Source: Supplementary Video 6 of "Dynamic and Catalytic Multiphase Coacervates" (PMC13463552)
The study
The authors mix oppositely charged polymers in water to make cell-free droplets containing several coexisting liquid phases, and test how pH affects their organisation and chemistry. The polymer pairs here are DEAE-dextran/CM-dextran, polylysine/polyaspartate and polyhistidine/polyaspartate (no ATP). The paper identifies the inner phase as polyhistidine-rich.

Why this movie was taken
Two reactions run at once. Urease (0.2 mg/mL) with urea (5 mM) raises the pH from a mildly acidic start, while CDFDA (20 µM in the caption), a nonfluorescent ester, can be hydrolysed to the green fluorescent dye CDF. Single field, confocal overlay: grey is transmitted light (DIC), green is CDF. CDF fluorescence also depends on pH, being brighter above about pH 5. White arrows were added by the authors to point out phases and features of the green signal. One frame every 30 s for 60 min; clock in seconds; scale bar 10 µm.

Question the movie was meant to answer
As the pH is changed, does green product form, where and when, and does the shape or arrangement of the droplets change?

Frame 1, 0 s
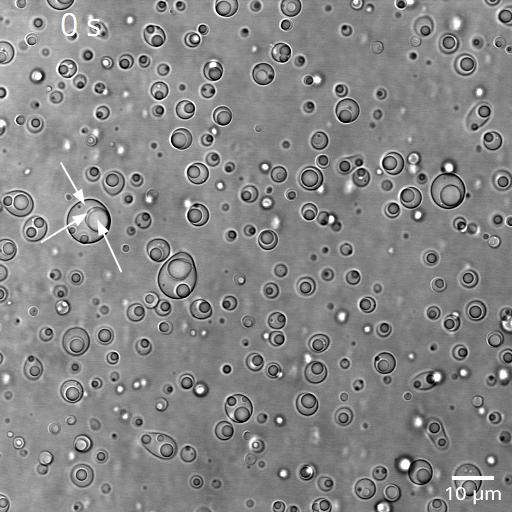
These are cell-free droplets made of oppositely charged polymers. Each polymer pair condenses into its own water-rich liquid, and the liquids stay immiscible because they differ in charge density, water content and interfacial tension. The shell need not be dextran at this stage. In the same paper's labelled urease runs, droplets at about pH 4.5-4.7 have polylysine-rich liquid around polyhistidine-rich cores and no DEAE-dextran-rich phase; that phase appears outside only as the pH rises. If this movie starts as acidic, the shell is probably polylysine-rich.

Polyhistidine is the pH-sensitive part: its imidazole groups are protonated and bind polyaspartate in mild acid, but lose charge around pH 6. Urease will turn urea into ammonia and raise the pH, which should weaken that pairing. Histidine side chains can also catalyse ester hydrolysis (PMC5676709), so the same shift might speed CDFDA hydrolysis.

At 0 s the droplets are assembled and nested: most enclose at least one smooth, round core, and the arrows point to the shell, a thin rim and the core of the largest one, consistent with three phases. Several droplets hold two or more separate cores, and some are elongated around them, suggesting recent or slow fusion. No CDF signal is visible, so little product has formed, although acid could also dim a small amount of dye.

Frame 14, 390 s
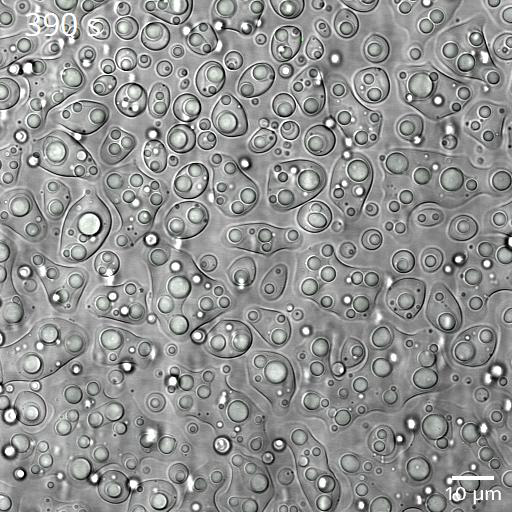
The droplets are settling and merging from the outside in, while CDF begins to appear in their cores. More droplets reach the focal plane during the first two minutes, probably by sinking. Their outer phases then join into broad, angular patches that each hold many cores. The largest droplet is round at 60 s, is drawn to a point by 120 s, and stays that way. A free liquid droplet would round up, so the shell liquid is probably wetting the chamber floor and pinned there, which may also explain some elongated droplets at 0 s. A pH-driven fall in interfacial tension could contribute.

Most cores stay round and separate inside shared shells, so rising pH has not visibly dissolved them. A faint CDF signal is now spread across many cores, with little in the shells or surrounding solution. This suggests that product forms or collects there, though deprotonation could also brighten existing dye. The overlay cannot show which inner phase carries out the hydrolysis.

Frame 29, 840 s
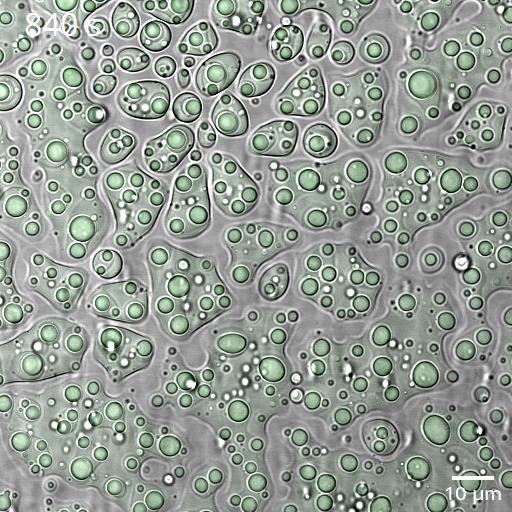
CDF signal now builds steadily in all the coacervate phases, with a clear order: strongest in the cores, about a third as strong in the shells, and almost none in the surrounding solution. The shell signal is new. CDF may be leaking out of the cores and being held by cationic polymer in the shell, or some ester may be hydrolysed in the shell itself. The gradual rise fits continuing hydrolysis, but rising pH could also brighten existing dye, and final location need not mark where the dye was made.

The shells keep coalescing. The largest droplet opens into its neighbours by about 540 s, and by 690 s they share one broad patch. Its large core survives that merger intact. Most cores stay round and separate, but touching cores can fuse fast. One pair becomes a single body between 450 and 480 s and is nearly round by 840 s. A second pair fuses between 690 and 720 s: it first spans about 9 by 4.5 µm, nearly twice as long as wide, then shortens to about 1.5 times by 840 s. The cores are therefore liquid, and shell liquid or adhesion to the floor probably keeps most apart.

In the paper's labelled urease runs, polyhistidine-rich cores also survive the pH rise, so intact cores here do not mean that the pH has stayed low.

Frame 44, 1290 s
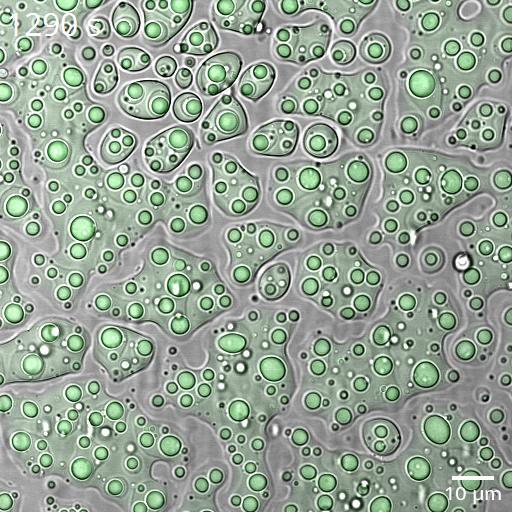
CDF keeps accumulating in the coacervates: cores and shells are both about twice as bright as at 840 s, still in the same order, with little signal in the solution. Urease has probably carried the pH past the dye's sensitive range by now, so this later rise points more to continuing ester hydrolysis, though no pH readout confirms it.

The shells also go on coalescing. A round droplet joins the neighbouring broad patch by 1110 s, another droplet opens into the adjoining patch by 1200 s, and two more are absorbed by 1290 s. As they join, sharp outlines give way to softer edges, as expected if domed droplets flatten into a wetting film.

Most cores barely move during these mergers, so they are probably resting on or adhering to the floor, which may separate them more than shell viscosity does. The oval core that shortened quickly after its fusion has now stopped relaxing: it stays about 1.5 times as long as wide from 900 s onward. A merely viscous liquid would keep rounding up, so fast relaxation followed by arrest points to pinning on the floor.

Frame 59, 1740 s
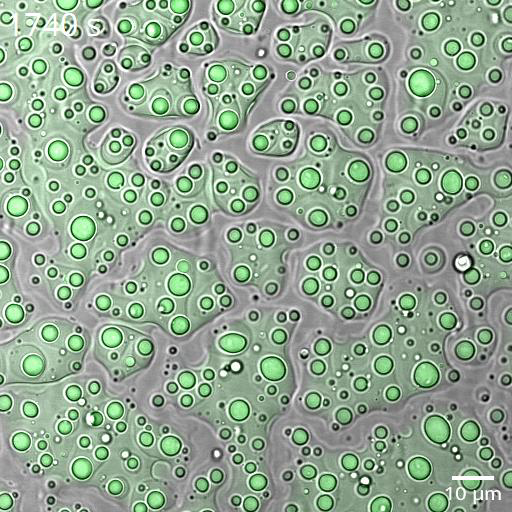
The shells are still coalescing, mostly by consuming the remaining separate, sharp-edged droplets. By 1380 s three of these have opened into one shared patch and another has joined its neighbour. By 1500 s a droplet has emptied into the broad patch beside it, and by 1530 s another has done the same. Shell liquid therefore flows and merges within tens of seconds once an interface ruptures, so draining the solution film between pinned shells is probably the slow step.

The cores hold their positions throughout, and the oval one is still oval. Small bodies drift freely through the same shells, which favours floor adhesion over shell viscosity as what holds the cores. Some faint rings around cores vanish as their droplets merge, so those were probably curved shell surfaces, although an inner phase that dissolves or mixes would look the same.

CDF rises strongly in cores and shells, again in that order: both gain about 40-45% over this interval, and the absolute gain is close to that of the previous interval. Product is therefore still accumulating at nearly the same pace, with no clear sign yet that hydrolysis is slowing. Nesting persists.

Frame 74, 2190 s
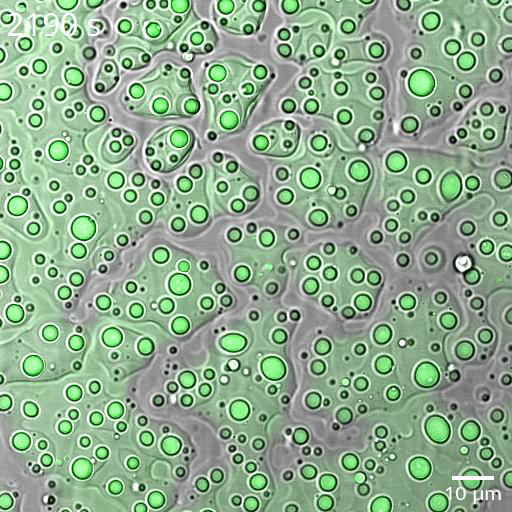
CDF-positive liquid is now spreading into the remaining solution gaps as well as merging droplet by droplet. A narrow gap between two neighbouring droplets holds it by 1980 s, and by 2190 s it has filled much of the solution around them; it covers about 60% of the field between cores, up from 53% at 1800 s. This takes minutes, slower than the earlier mergers, as expected for a wetting front creeping across the floor. Old droplet outlines stay visible inside the continuous patch. Liquid may surround a droplet before the two level out, or a separate outer phase may be enveloping it: in the paper's labelled urease run, DEAE-dextran-rich liquid floods the gaps around intact polylysine-rich droplets. Rings around two large cores disappear, fitting flattening domes.

The cores stay separate and anchored, with one exception. A slightly oval core fuses with a small body lying beside it between 1770 and 1800 s and becomes a teardrop; a second small body reaches it by 1830 s and is no longer distinct by 1860 s. The core then stays lemon-shaped, about 1.4 times as long as wide. Such rapid fusion with pointed ends left behind suggests a liquid whose edge is pinned.

CDF signal rises further in shells and more modestly in cores, while open solution stays dim. Hydrolysis probably continues, but redistribution or thicker shell liquid could contribute. Cores remain brightest, and nesting persists.

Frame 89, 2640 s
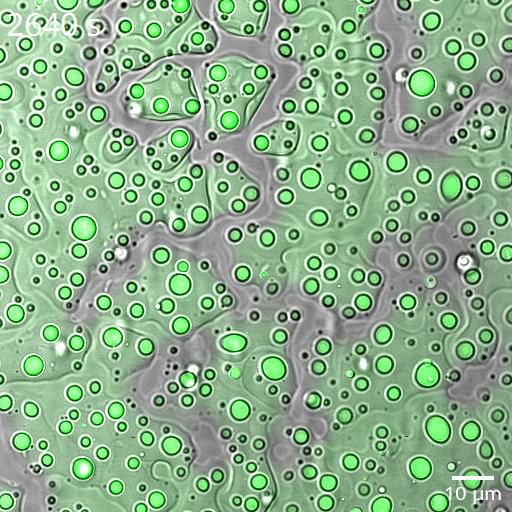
The shell liquid continues to close solution gaps, joining patches and absorbing isolated droplets. By about 2340 s the strip of solution between two central patches has filled, leaving continuous CDF-positive liquid. Covered area reaches about 67% of the field between cores by 2520 s, then levels off. A round droplet that stayed separate beside its neighbour until 2580 s has opened into it by 2640 s. Its cores do not shift, again suggesting floor adhesion. Other gaps persist, and one patch edge has become sharper, so the spreading is uneven; local pinning or thickness differences probably decide where it stalls.

Two small adjoining cores are now a single teardrop-shaped body. They probably fused without rounding up, fitting a pinned core liquid, though close overlap is possible. More bright bodies drift past from 2400 s; their composition cannot be told.

CDF rises by about a tenth in the shells. Cores brighten abruptly between 2460 and 2550 s, small ones most, then ease back; a step this fast suggests a shift of the optical section rather than a burst of hydrolysis. The larger cores now reach the top of the display range, so further gain in them would be hidden, and the shells are the better guide to continuing accumulation. Nesting survives.

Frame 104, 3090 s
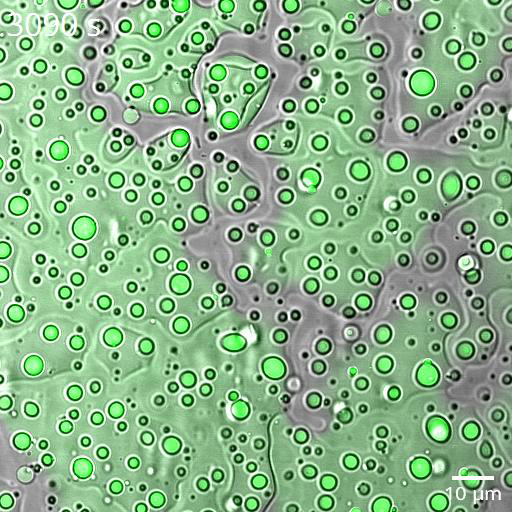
Shell liquid now floods solution pockets that had resisted it. Until 3000 s, two neighbouring pockets and a nearby strip of solution stay open with little change at their edges; they start to fill by 3030 s, and CDF-positive liquid covers all three by 3060 s. This abrupt filling after a long stall qualifies my slow-front picture at 2190 s: the edge was probably pinned and then broke free, although merging with shell liquid from above the focal plane is another possibility, favoured by three places filling almost together. By 2880 s a sharp-edged droplet has also opened into its neighbouring patch. Elsewhere, solution channels persist.

The cores in the flooded pocket do not move as the CDF-positive liquid arrives, which fits floor adhesion if the liquid really flowed past them. One small CDF-positive body behaves differently: it drifts through the shell to a large core, then rests against it from 3000 s without visibly fusing.

CDF still rises in the shells, by roughly a sixth since 2640 s, while the larger cores sit at the top of the display range and cannot show any gain. Product therefore probably continues to accumulate, though a thicker shell layer could also brighten the shells. Nesting remains intact.

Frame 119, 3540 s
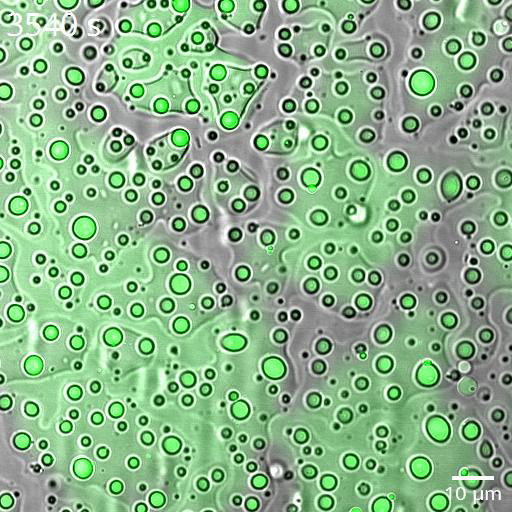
The CDF-positive area first expands, then partly withdraws. By 3240 s it fills the lower end of the central solution strip; by 3540 s that strip has reopened, several smaller droplets nearby have lost most of their signal, and a new dim gap appears. Covered area between cores falls from about 69% at 3240 s to 63% by 3480 s. Many outlines barely move, so the shell layer is probably thinning or shifting relative to the confocal section, rather than losing dye. This reversal makes my "flooding" at 3090 s less certain, and weakens cores sitting still there as evidence of floor adhesion.

Some coalescence is clearer. A sharp boundary between two lower patches vanishes by 3240 s, and the large triangular droplet opens into its neighbour between 3480 and 3510 s, without displacing its cores. A small CDF-positive body settles against a small core by 3180 s without visibly fusing, and the oval core remains oval.

Cores stay brightest, but the larger ones are at the top of the display range and cannot report further gain. Shells that stay covered brighten by about a tenth until roughly 3360 s and then change little, so net CDF accumulation is probably only now levelling off. Through nearly an hour, core-in-shell nesting survives while the shells extensively merge.

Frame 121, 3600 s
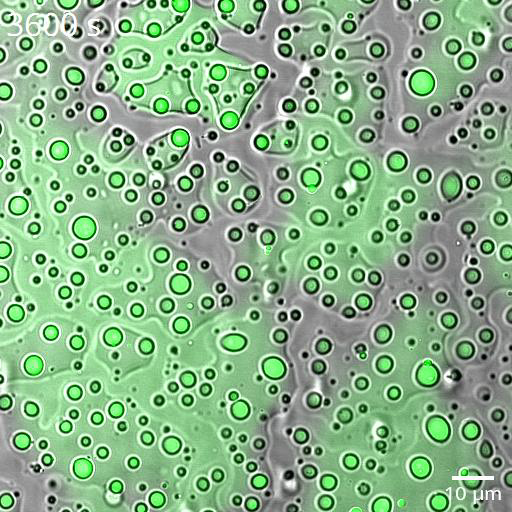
The shell liquid keeps withdrawing from the central solution strip, while the cores it surrounds stay in place. By 3570 s the strip has lengthened and reaches the dim gap at its lower end, and by 3600 s this gap has widened. A visible outline borders this opening, so local retraction of the shell layer is plausible, though a thinning layer or a shift in the optical section could look similar. No further droplet merger is clear.

The oval core has still not rounded up, and the small CDF-positive body against the largest lower-right core remains distinct. Other cores fused within a minute earlier, so contact without fusion suggests that some of these bodies differ in composition or are held apart by a thin film.

CDF stays brightest in the cores, then the shells, without a clear further rise. Net product accumulation has probably levelled off, through ester depletion or slower hydrolysis, but this rests on the shells because the larger cores are too bright for the display to show more. Over the hour, the coacervates accumulated CDF and their shells merged extensively, but core-in-shell nesting survived; without a separate polyhistidine or pH readout, the movie cannot show which phase drove hydrolysis.

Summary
These cell-free droplets form because oppositely charged polymers condense into coexisting liquids. Urease makes ammonia from urea, which should raise the pH and deprotonate polyhistidine. Neutral imidazole could then help hydrolyse CDFDA to CDF.

At 0 s the droplets are nested and show no CDF signal. Signal first appears at about 330 s and by 390 s marks many cores faintly, while shells wet the floor and merge. By 840 s CDF is strongest in cores, weaker in shells and low in solution. It then rises at a nearly steady pace to about 1740 s. Later the larger cores reach the top of the display range, but shells keep brightening until about 3360 s and then level off.

Shell liquid merges into broad patches, while most cores stay separate and in place. After 3240 s, parts of the CDF-positive layer dim or withdraw; retraction, thinning or a focus shift could explain this. Core-in-shell nesting survives, but the movie does not establish which phases remain. In the paper's labelled urease runs, the shell is polylysine-rich at the acidic start, a dextran-rich phase appears outside as the pH rises, and polyhistidine-rich cores persist. The late spreading liquid here could be such an outer phase.

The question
The movie answers this partly. CDF signal does appear, first faintly in cores (from about 330 s), then in cores and shells (840 s), and strengthens for most of the hour. Product therefore collects in coacervates, but may have formed elsewhere, and rising pH could brighten existing dye. Without a pH readout or runs lacking urease or polyhistidine, the movie cannot link hydrolysis to the pH change or to one phase.

Arrangement clearly changes: separate droplets at 0 s become angular, multi-core patches by 840 s and wide films by 2190–3090 s. Wetting and coalescence could cause this without pH, but a new outer phase could contribute. Most cores remain round, and no wholesale core dissolution is visible.

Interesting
1. Larger cores look brighter than many smaller ones late in the movie, but the two are equal at 900 s, and small cores brighten and dim again within minutes around 2550 s. The difference is therefore probably at least partly optical, with small cores filling less of the section. Z-stacks with unsaturated settings and a pH-insensitive dye would show whether composition also differs.

2. Cores that touch can fuse within 30 s, yet stop short of round: one pair relaxes from 1.95 to about 1.5 times as long as wide in three minutes, then holds that shape for 45 minutes. Fast relaxation followed by arrest favours pinning to the floor over viscosity alone. Compare coated floors or suspended droplets, and measure FRAP in the cores.

3. Small CDF-positive bodies drift through shells and rest against cores without visibly fusing (3000–3600 s), although other small bodies did fuse with a core at 1770–1860 s. Those that do not fuse may be a distinct phase, possibly polyhistidine that condensed or was displaced as it lost charge. That identity is a guess. Labelled polyhistidine, imaged with a ratiometric pH probe and with urease omitted, would test it.

